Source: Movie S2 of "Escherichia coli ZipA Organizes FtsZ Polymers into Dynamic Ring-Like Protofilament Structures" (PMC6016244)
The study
FtsZ is a bacterial tubulin homolog that forms GTP-dependent protofilaments, held at the membrane by FtsA and ZipA. The authors use E. coli genetics, electron microscopy on lipid monolayers and fluorescence imaging on lipid bilayers to test how ZipA affects the bundling and dynamics of FtsZ filaments.

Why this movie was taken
It is the GMPcPP counterpart of a movie made with GTP; GMPcPP is described as a nonhydrolyzable GTP analogue. There are no cells: purified FtsZ labelled with Alexa Fluor 488 (green; 1 µM) lies on a supported bilayer of E. coli polar lipids, to which His-tagged soluble ZipA is attached at low density (0.5% nickel-chelating lipid). ZipA is not seen in this channel. GMPcPP (0.5 mM) is added to trigger polymerization. Confocal microscopy, one panel. No clock or scale bar is visible in the two frames seen; the frame interval is unsure. Texture size differs between first and last frames, so magnification or field may change; the paper does not say.

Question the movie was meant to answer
How is FtsZ arranged on the ZipA-coated membrane with GMPcPP, and does the pattern move or change over time?

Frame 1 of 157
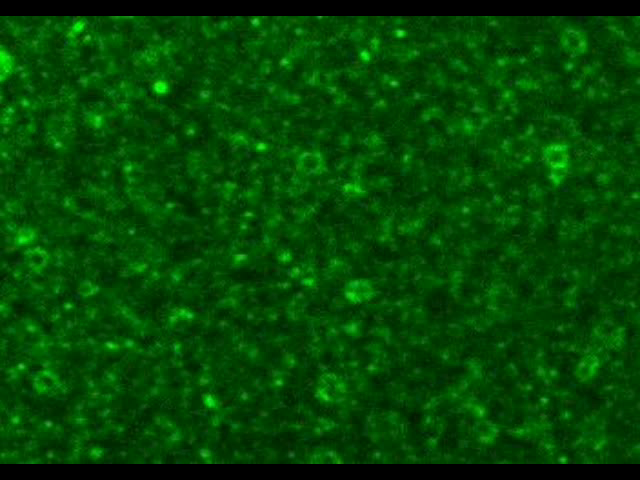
FtsZ is the tubulin-like protein that builds the division ring in E. coli. Its subunits join head to tail when they carry GTP, and the subunit contact completes the site that hydrolyses it. Hydrolysis weakens the filament, so subunits keep leaving and returning, and filaments can treadmill. FtsZ cannot bind lipid itself; here its C-terminal tail is held by ZipA, which is fixed sparsely to the bilayer through its His-tag and is unseen. GMPcPP should allow assembly while largely blocking hydrolysis, so the test is whether FtsZ still forms a pattern on ZipA and whether that pattern can move without turnover.

At this point FtsZ is already on or close to the membrane but poorly organised: its label forms a dense field of small puncta and short, faint streaks over a diffuse haze, with no long bundles or connected network. The puncta are probably short filaments or small clusters, though FtsZ can also bind ZipA unpolymerized, so this may be the start of assembly. A few small closed rings stand out. FtsZ coating attached lipid vesicles or the edges of bilayer defects is the likelier reading: similar rings are present in the first frame of the paired GTP movie, and in other work FtsZ with ZipA and GMPcPP curves at only 100 to 200 nm (PMC5473857), too tight for a confocal microscope to show as a hollow ring. Wider curved filaments are not excluded. One frame cannot show whether anything is moving.

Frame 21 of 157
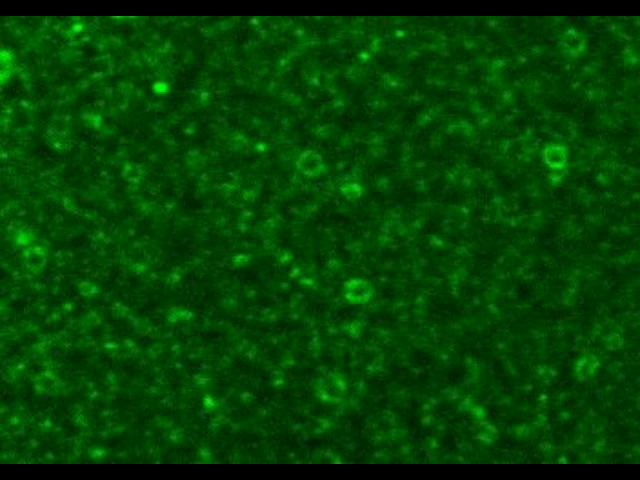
FtsZ stays where it was over this interval. The brightest clusters and all the clear rings hold their positions, so these assemblies are anchored and long-lived, not drifting or travelling along the bilayer. This fits subunits that hydrolyse their nucleotide poorly and so leave filaments slowly, though attachment through many ZipA contacts, or FtsZ stuck to membrane defects, would also hold them still.

The clearest change is at the ring below the central one, which starts as a nearly filled disc and becomes a hollow ring by frame 14 while its rim stays about as bright. FtsZ there is therefore confined to a rim, as on a vesicle or around a bare patch of bilayer, although a small focus change could also open the centre. The finer material between the rings softens, with many faint puncta blurring into short streaks, and total label falls by about a tenth before beginning to recover at frame 20. Bleaching, focus or image compression explains that as well as a change in assembly does, and no bundles or network appear.

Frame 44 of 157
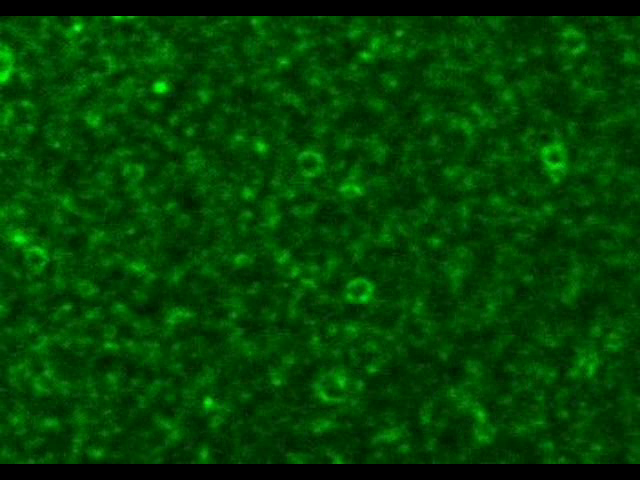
FtsZ keeps its larger assemblies in place while the pattern around them alters slowly; successive images remain very alike. The row of puncta between the central ring and the ring below it dims somewhat but stays in place, and above it a faint curved strand becomes visible by frame 38. Near the lower right, FtsZ fills in along a broad arc around a brighter spot that was there from the start, making the arc clearest at frame 38. Short filaments probably bind or come alongside one another on shared ZipA, which does not require hydrolysis.

The rings differ from one another. The central ring and the one below it keep clear hollow centres, the large lower ring shows two bright sides with an open rim between them, the right-hand ring runs together with its tail into a teardrop, and a small ring near the lower right loses its outline into a patch. FtsZ on these structures can therefore probably be redistributed, or the membrane beneath it can deform. No long bundles, waves or directional travel of FtsZ appear.

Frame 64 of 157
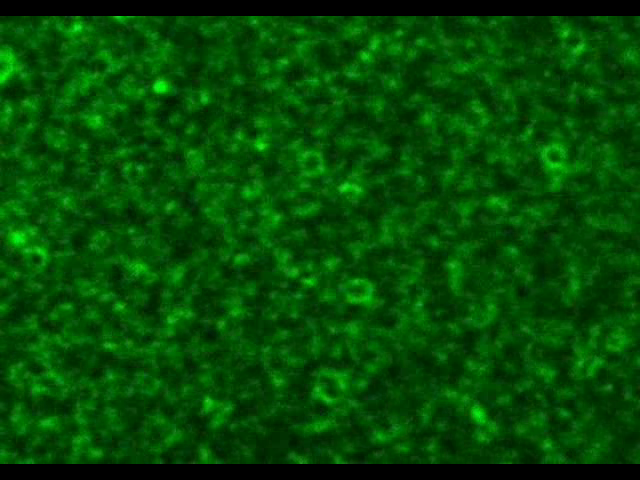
FtsZ now builds up across the membrane between the rings. The mesh of patches and short curved streaks brightens by about an eighth, while the rims of the rings keep nearly the same brightness, so the rings stand out less because their surroundings fill in, not because they lose FtsZ. Neither bleaching nor a simple gain change would do this. Probably more FtsZ is joining short filaments on ZipA, which hydrolysis does not prevent; a small focus shift toward the bilayer remains possible.

FtsZ also gathers at particular sites. To the right of the ring below centre, a short upright streak that was faint before becomes a distinct bar. Near the lower right, the spot on the broad arc brightens sharply in one step at frame 56 and keeps that brightness, as if a filament or cluster had bound there and stayed. The upper right ring is reduced to two bright arcs, and the ring below centre becomes more angular. No long bundles, waves or directional travel appear.

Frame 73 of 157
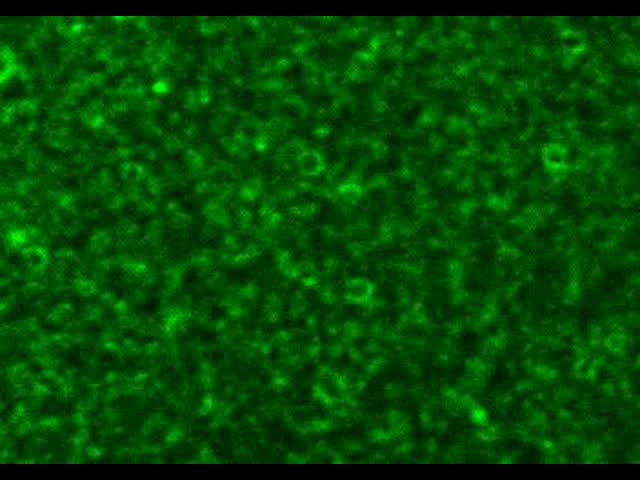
FtsZ changes little over this interval, and its larger assemblies stay anchored. Left of centre, a short oblique streak of FtsZ shows more clearly against a darkening background; it lies where a fainter streak could already be seen in earlier images, so this is a lasting assembly rather than patches newly joining. The bright patch below it also strengthens. The upright bar to the right of the ring below centre keeps its place and sharpens. Such persistence is what slow subunit loss under GMPcPP would give, although strong attachment through several ZipA contacts would do the same.

FtsZ is lost in two places: the tail below the right-hand ring fades while the ring persists, and a wedge-shaped patch near the lower edge shrinks to a spot. Slow exchange or a small filament movement could explain both. The general build-up of label does not continue here, so binding may have paused. The change comes in one step, at frame 68, and no waves or directional travel appear.

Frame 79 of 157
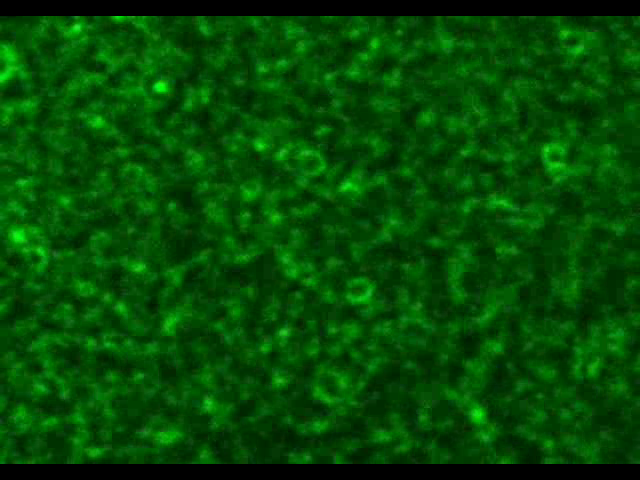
FtsZ gains label at a few places while the assemblies already present stay put. It gathers into a second small arc against the upper left side of the central ring, where there was almost none before, and short streaks appear left of and below the right-hand ring. The oblique streak left of centre strengthens and now reads as a straight piece separate from the bright patch below it. Short filaments have probably bound from solution or come alongside one another on shared ZipA; neither needs hydrolysis. The small ring left of the central one opens below into an arch but keeps its site.

Nearly all of this appears in one step at frame 74 and then barely changes, most likely because the video repeats frames. Neither the abruptness nor the stillness therefore measures FtsZ kinetics. The streak has nonetheless survived from one real image to the next, so its stability does not rest on repeated frames alone.

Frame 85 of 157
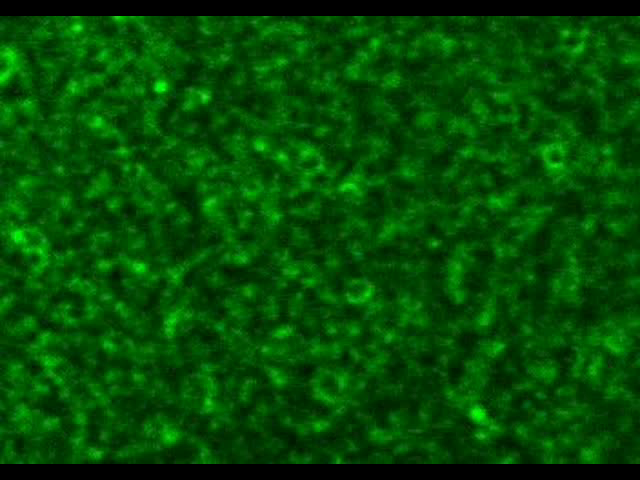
FtsZ assemblies again mostly persist and gain label. Left of centre, the straight streak stays, and a second faint strand now runs down toward its upper end from a brightening patch, so the two nearly meet; the membrane along the left of that patch darkens as it forms. The small arc beside the central ring draws together into a compact spot at the same place. The upright bar right of the ring below centre, visible since early in the movie, remains distinct. The streaks below the right-hand ring merge into a vague oblique patch, so I probably gave those too much weight as lasting alignment.

These changes again arrive in one step, at frame 80, six frames after the last. Each acquired image is probably held for about six video frames, so these survivals are between successive real images. Short filaments are probably being added and held by several ZipA tethers or lateral contacts; none of this requires hydrolysis. Detector noise could still create or hide the faintest links. No waves or directional travel appear.

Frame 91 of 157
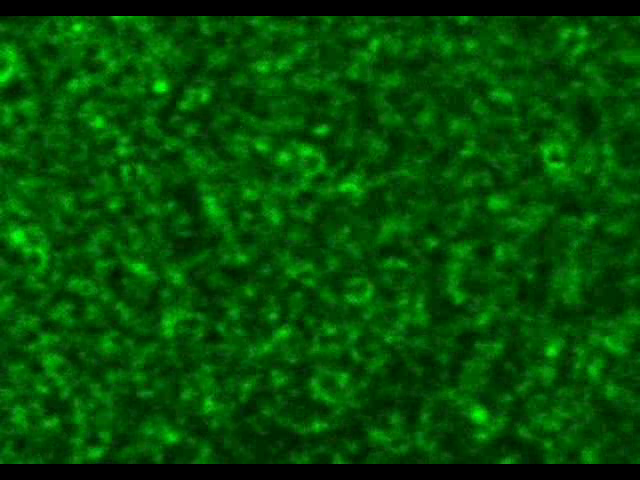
FtsZ adds to assemblies at fixed sites, and no pattern travels along the membrane. Toward the lower right, above and to the right of the older bright cluster, a compact cluster appears in a single step on membrane that was bare before, at about twice the local brightness. With no approach visible, a preformed filament or cluster probably landed from solution and was caught by ZipA, although rapid condensation from nearby material between images is possible. Left of centre, FtsZ gathers into a thicker, slanted streak where only a patch and a faint strand lay before; the straight streak below it looks a little shorter. Joining of short filaments on shared ZipA would explain this without hydrolysis.

The central, right-hand and lower rings and the upright arc right of the ring below centre stay anchored, the arc now with a hooked lower end. A faint arc forms under the large lower ring.

The change again comes in one step, at frame 86, which supports the roughly six-frame hold. With such sparse sampling, fast filament movement between images could be missed.

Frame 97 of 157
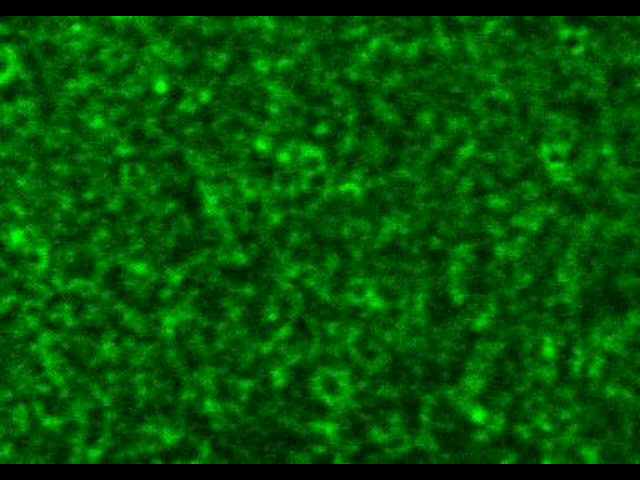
FtsZ gathers further on assemblies that stay in place. The large lower ring, earlier open on one side, now has a more complete rim around a clear dark centre, while the smaller ring above it loses its even outline as a bright patch forms on its lower right side. FtsZ coating the membrane around a vesicle or bilayer defect would sharpen a dark centre in this way; filaments closing along a curve could look the same, and neither needs hydrolysis.

Toward the lower right, a new cluster forms just above the older bright one, and another appears under the large lower ring where there had been a faint arc. Both come in a single step. The isolated cluster that landed earlier persists, as do the slanted streak, which strengthens, and the upright arc, so these are more than single-image noise.

The straight streak left of centre also persists, its far end now close to the foot of the slanted streak. Again the change comes in one step, at frame 92, with no directional travel.

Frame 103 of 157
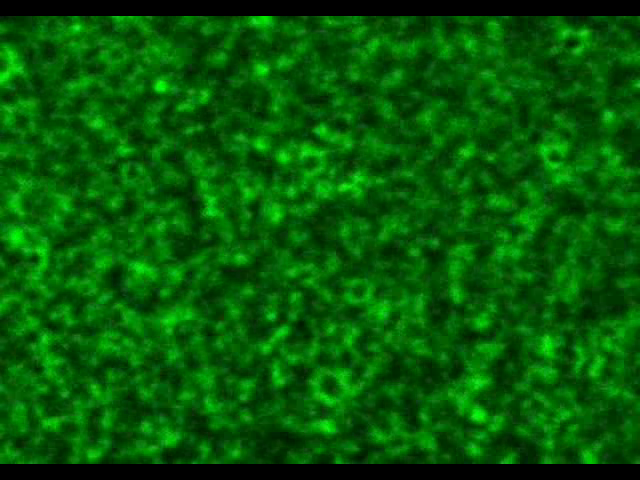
FtsZ keeps adding to compact assemblies while the rings hold their sites. The patch that had gathered against the smaller ring above the large lower one now sits apart from it as a separate cluster, and the ring again shows a closed outline round a dark centre, so I gave its uneven outline too much weight. The upper right ring also shows a darker centre within its patchy rim. Dark centres that sharpen as the surrounding membrane brightens fit a vesicle or bare patch that excludes FtsZ at its middle, though curved filaments are not ruled out.

Around the central ring, FtsZ gathers into a short arc above and to the right and a brighter cluster below and to the left. The cluster above the older lower right one becomes more compact and brighter. The slanted streak thins slightly; the large lower ring and upright arc persist.

The whole field also brightens by about a tenth. The rise grows line by line through the scan, so a change in illumination, detection or focus is as likely as sudden binding. The change again comes in one step, at frame 98, with no directional travel.

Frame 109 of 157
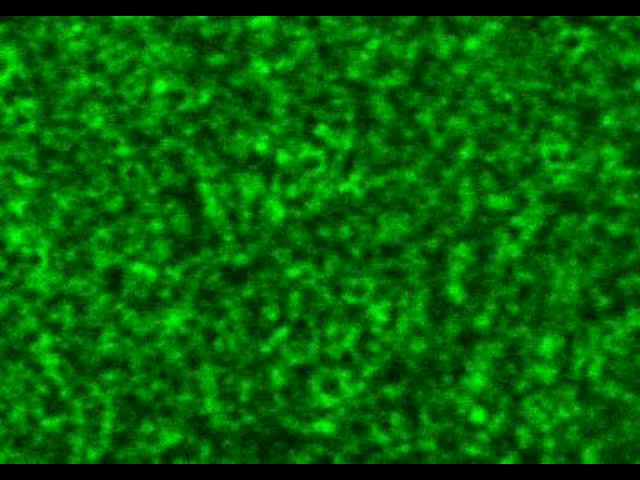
FtsZ assemblies stay at their sites while the whole field brightens by another tenth. This brightening continues smoothly along the scan from the last image, so it may come partly from illumination, detection or focus and cannot be read simply as more bound FtsZ. Rings stand out less in it: the central ring opens on its left into a hook, and the rims of the smaller ring above the large lower one, the upper right ring and the right-hand ring look patchier. Their dark centres remain, so the sites are not lost; their rims are becoming hard to tell from the FtsZ around them.

Left of centre, the slanted streak persists and reaches further down, with the straight streak still below it. A short upright streak forms above the upright arc. Persistence at the same places suggests filaments held by several tethers, which can shift, bend or recruit neighbours without hydrolysis. Clustered ZipA or membrane defects could also favour these sites. The change comes in one step, at frame 104, and no directional travel follows.

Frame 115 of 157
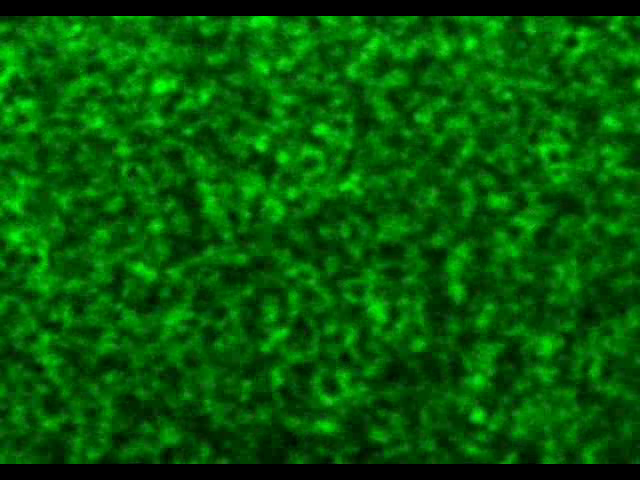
FtsZ appears as a longer, smoother strand below the slanted streak, but this is not a new filament: the straight streak that has lain there all along now runs into the patch beyond its upper end. Short filaments may have joined or come to lie side by side on shared ZipA, although stronger compression smoothing in this image would also blend neighbouring patches. It remains isolated, so this is not a bundled network.

The slanted streak and upright arc persist, as do the large lower ring and the lower right clusters, and the small ring left of the central one is again faintly hollow. The field dims progressively down the scan, from slightly brighter at the top to a fifth darker at the bottom, while the pattern itself is little changed. A change in illumination, detection or focus during one scan explains this far better than FtsZ detaching, so I would not read it as disassembly. The change comes in one step, at frame 110, with no directional travel.

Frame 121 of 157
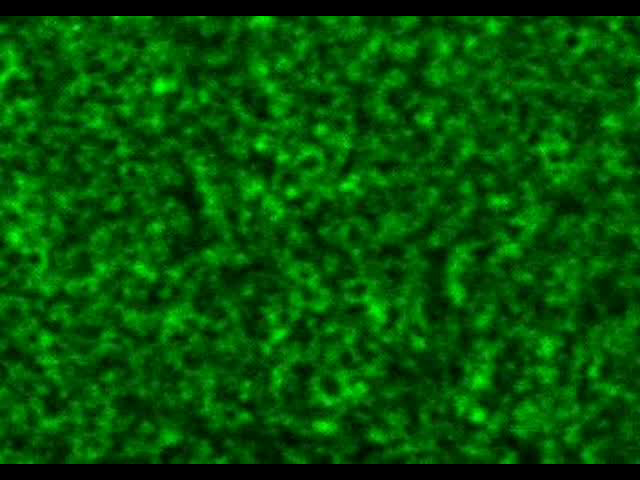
FtsZ keeps its assemblies at the same sites and concentrates further on some of them. Left of centre, the slanted streak becomes longer, more continuous and markedly brighter than its surroundings, with the dark gap along its left side persisting, as if short filaments had aligned on shared ZipA and nearby FtsZ had joined them. The upright arc reads as one smoothly bent strand with its upper end reaching toward patches on its right. Bending, end joining or binding of further filaments could do this without hydrolysis.

The strand below the slanted streak remains in place, although it looks patchier as the image sharpens at frame 121; compression had probably made it look smoother than it was.

The upper part of the field dims while the lower part does not change. This completes the dimming that began part-way through the previous scan, so it reflects illumination, detection or focus rather than local loss of FtsZ. The central and large lower rings and the lower right clusters stay anchored. The step comes at frame 116, with no directional travel.

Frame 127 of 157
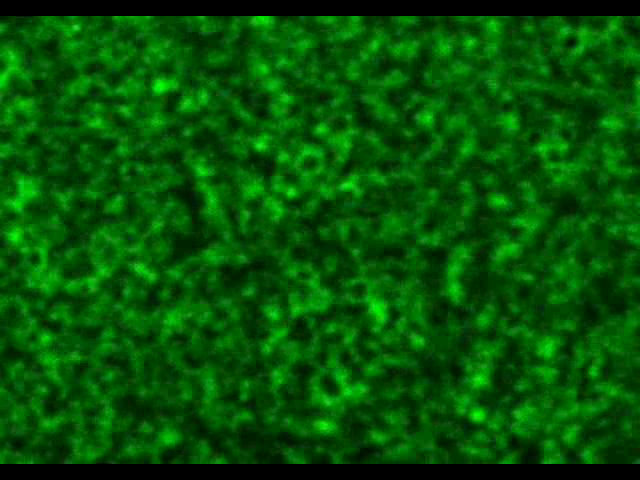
FtsZ closes up again on the central ring, which regains an even rim around a dark centre after being open on its left. Short filaments could have bent or bound along the same curve, or FtsZ could have filled in around a vesicle or bare patch of bilayer. None of these requires hydrolysis, and noise could still hide or restore part of a thin rim.

The slanted streak left of centre persists through another image and brightens into a cleaner strand, its lower end now meeting the faint strand from the left. The upright arc keeps its bent shape, and patches to its right gather into a short oblique streak. A bright patch also builds up at the left edge, above the ring there, where there was little FtsZ before. The small rings between the central and large lower rings fill in and lose definition.

The change comes in one step, at frame 122, after which the pattern holds. FtsZ is consolidating at fixed sites, with the gaps between them darkening slightly, and there are still no waves, directional travel or bundled network.

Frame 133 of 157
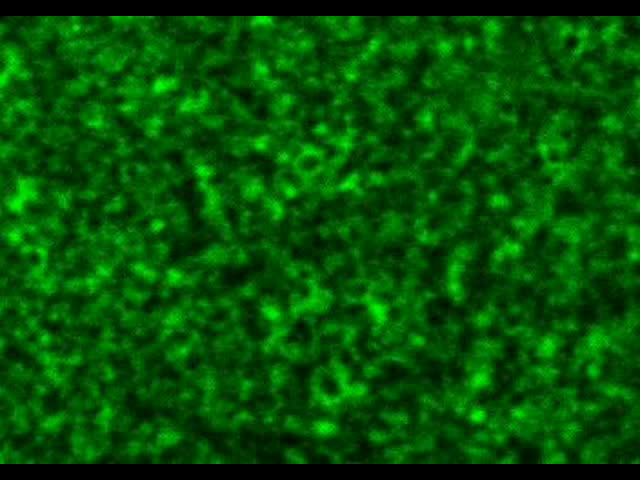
FtsZ now consolidates noticeably into fewer, brighter pieces. Left of centre, below the dark gap, a patch that had faded becomes a bright compact cluster in one step, and the cluster between the central and large lower rings brightens and branches. The slanted streak above them also becomes more distinct, though beaded, which suggests several filaments in a row rather than one continuous strand. Filaments or clusters have probably bound from solution or gathered nearby FtsZ on shared ZipA, without needing hydrolysis; slow subunit loss under GMPcPP would let them stay.

The short oblique streak right of the upright arc separates: its lower part becomes a compact, slightly hooked cluster, and its upper part joins a diffuse band running up toward the right-hand ring. It was probably a loose group of short filaments. Above the upright arc, patchy label narrows into a short curved streak.

The upright arc keeps its place and curvature, and the central and large lower rings remain hollow. The change comes in one step, at frame 128; the grainier texture at frame 133 is compression. No directional travel appears.

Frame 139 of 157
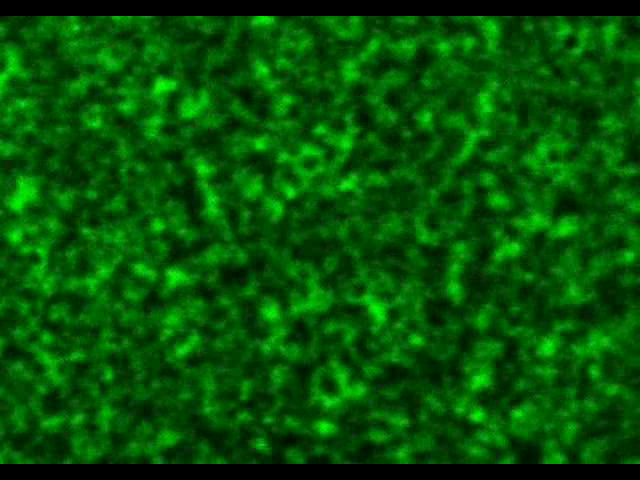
FtsZ lengthens one of its short assemblies while most others hold their sites. The short curved streak above the upright arc persists and now nearly meets a new bright segment above it, giving a kinked strand with a faint tail running down toward a small hook. The kink suggests two or more short filaments meeting end to end or overlapping on shared ZipA rather than one filament growing. Binding of a preformed filament from solution would look the same, and neither needs hydrolysis.

Nearby, the diffuse band that led up toward the right-hand ring is replaced by two compact clusters, so that link was brief, and the ring itself loses its even outline. The central ring becomes patchier and the upright arc more beaded, but both stay in place, as do the slanted streak, the hooked cluster and the large lower ring.

The change comes in one step, at frame 134, then holds. FtsZ is still regrouping locally, with no waves, directional travel or bundled network.

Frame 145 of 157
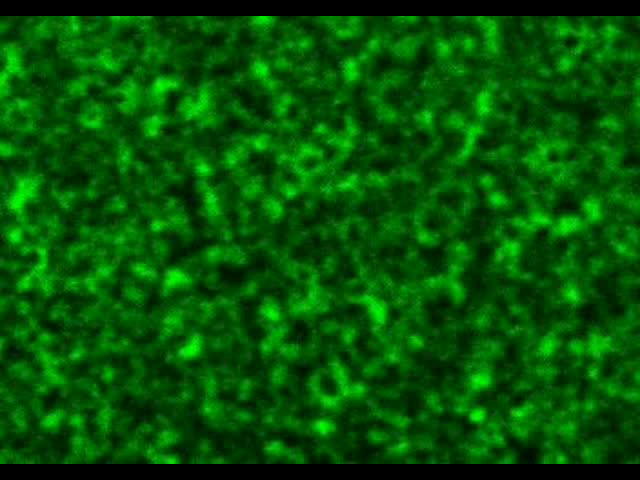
FtsZ now extends a row of clusters below the right-hand ring: a new bright cluster appears beside the existing ones on membrane that was bare before, giving a bent chain along the edge of a dark gap. With no approach visible, a short filament or cluster probably landed from solution, or condensed between images, and was held by ZipA. The uneven brightness suggests touching pieces rather than one filament.

The kinked strand above the upright arc survives into this image and brightens, which favours a real assembly over chance alignment, but its faint tail is lost and its lower segment stands slightly more upright. Small filaments pivoting on mobile tethers would do this without hydrolysis. The hook below it now reads as an incomplete ring. The upright arc loses label along its upper part and gains a bright side branch near its lower end, again in one step.

The slanted streak and the central and large lower rings stay anchored. The change comes in one step, at frame 140, then holds, with no directional travel.

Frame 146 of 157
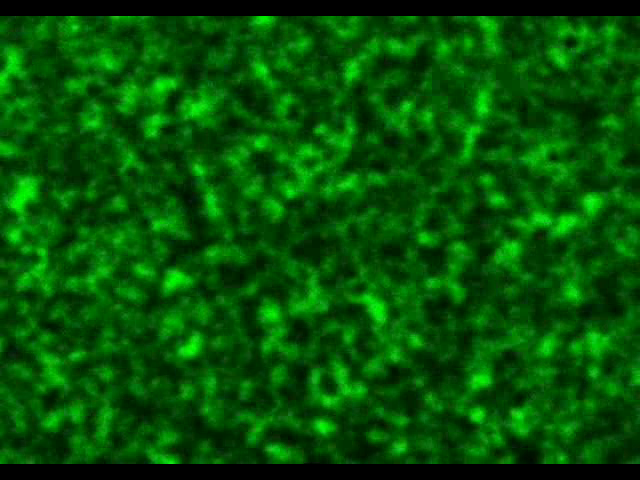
FtsZ holds nearly all its assemblies between these two images. The kinked strand survives into a third image and brightens a little; its lower segment is straighter and again slightly more upright, a change of only a few degrees, small enough to be noise along a thin strand or slight pivoting on mobile ZipA. The clusters below the right-hand ring also persist, but remain separate pieces, so I overstated their continuity as a chain.

The weaker parts change more. The incomplete ring below the kinked strand keeps its dark centre, its left side and the bright cluster at its lower edge, but the rest of its rim fades. The link between the upright arc and its side branch thins, while the bright end of the branch stays. Loosely joined short filaments could shift in this way without hydrolysis. The right-hand ring looks more open on its right side.

The central and large lower rings and the slanted streak keep their places. The change comes in one step at frame 146, six frames after the last, with no directional travel.

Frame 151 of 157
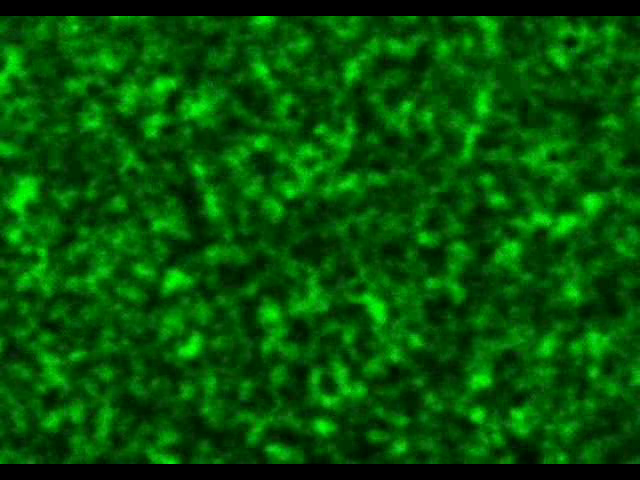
FtsZ shows no visible rearrangement over this interval: the kinked strand, the slanted streak, the clusters below the right-hand ring, and the central and large lower rings keep the same shapes, positions and relative brightness from frame 146 to frame 151. This is almost certainly one acquired image held for six video frames, as in earlier intervals, so the stillness is not evidence that GMPcPP freezes the filaments, and it adds no further support for the kinked strand's stability.

The hold does help in one way: the image varies so little within it that the larger changes between acquired images are not just compression flicker. They could still include detector noise or slight focus shifts alongside real regrouping of short filaments on ZipA.

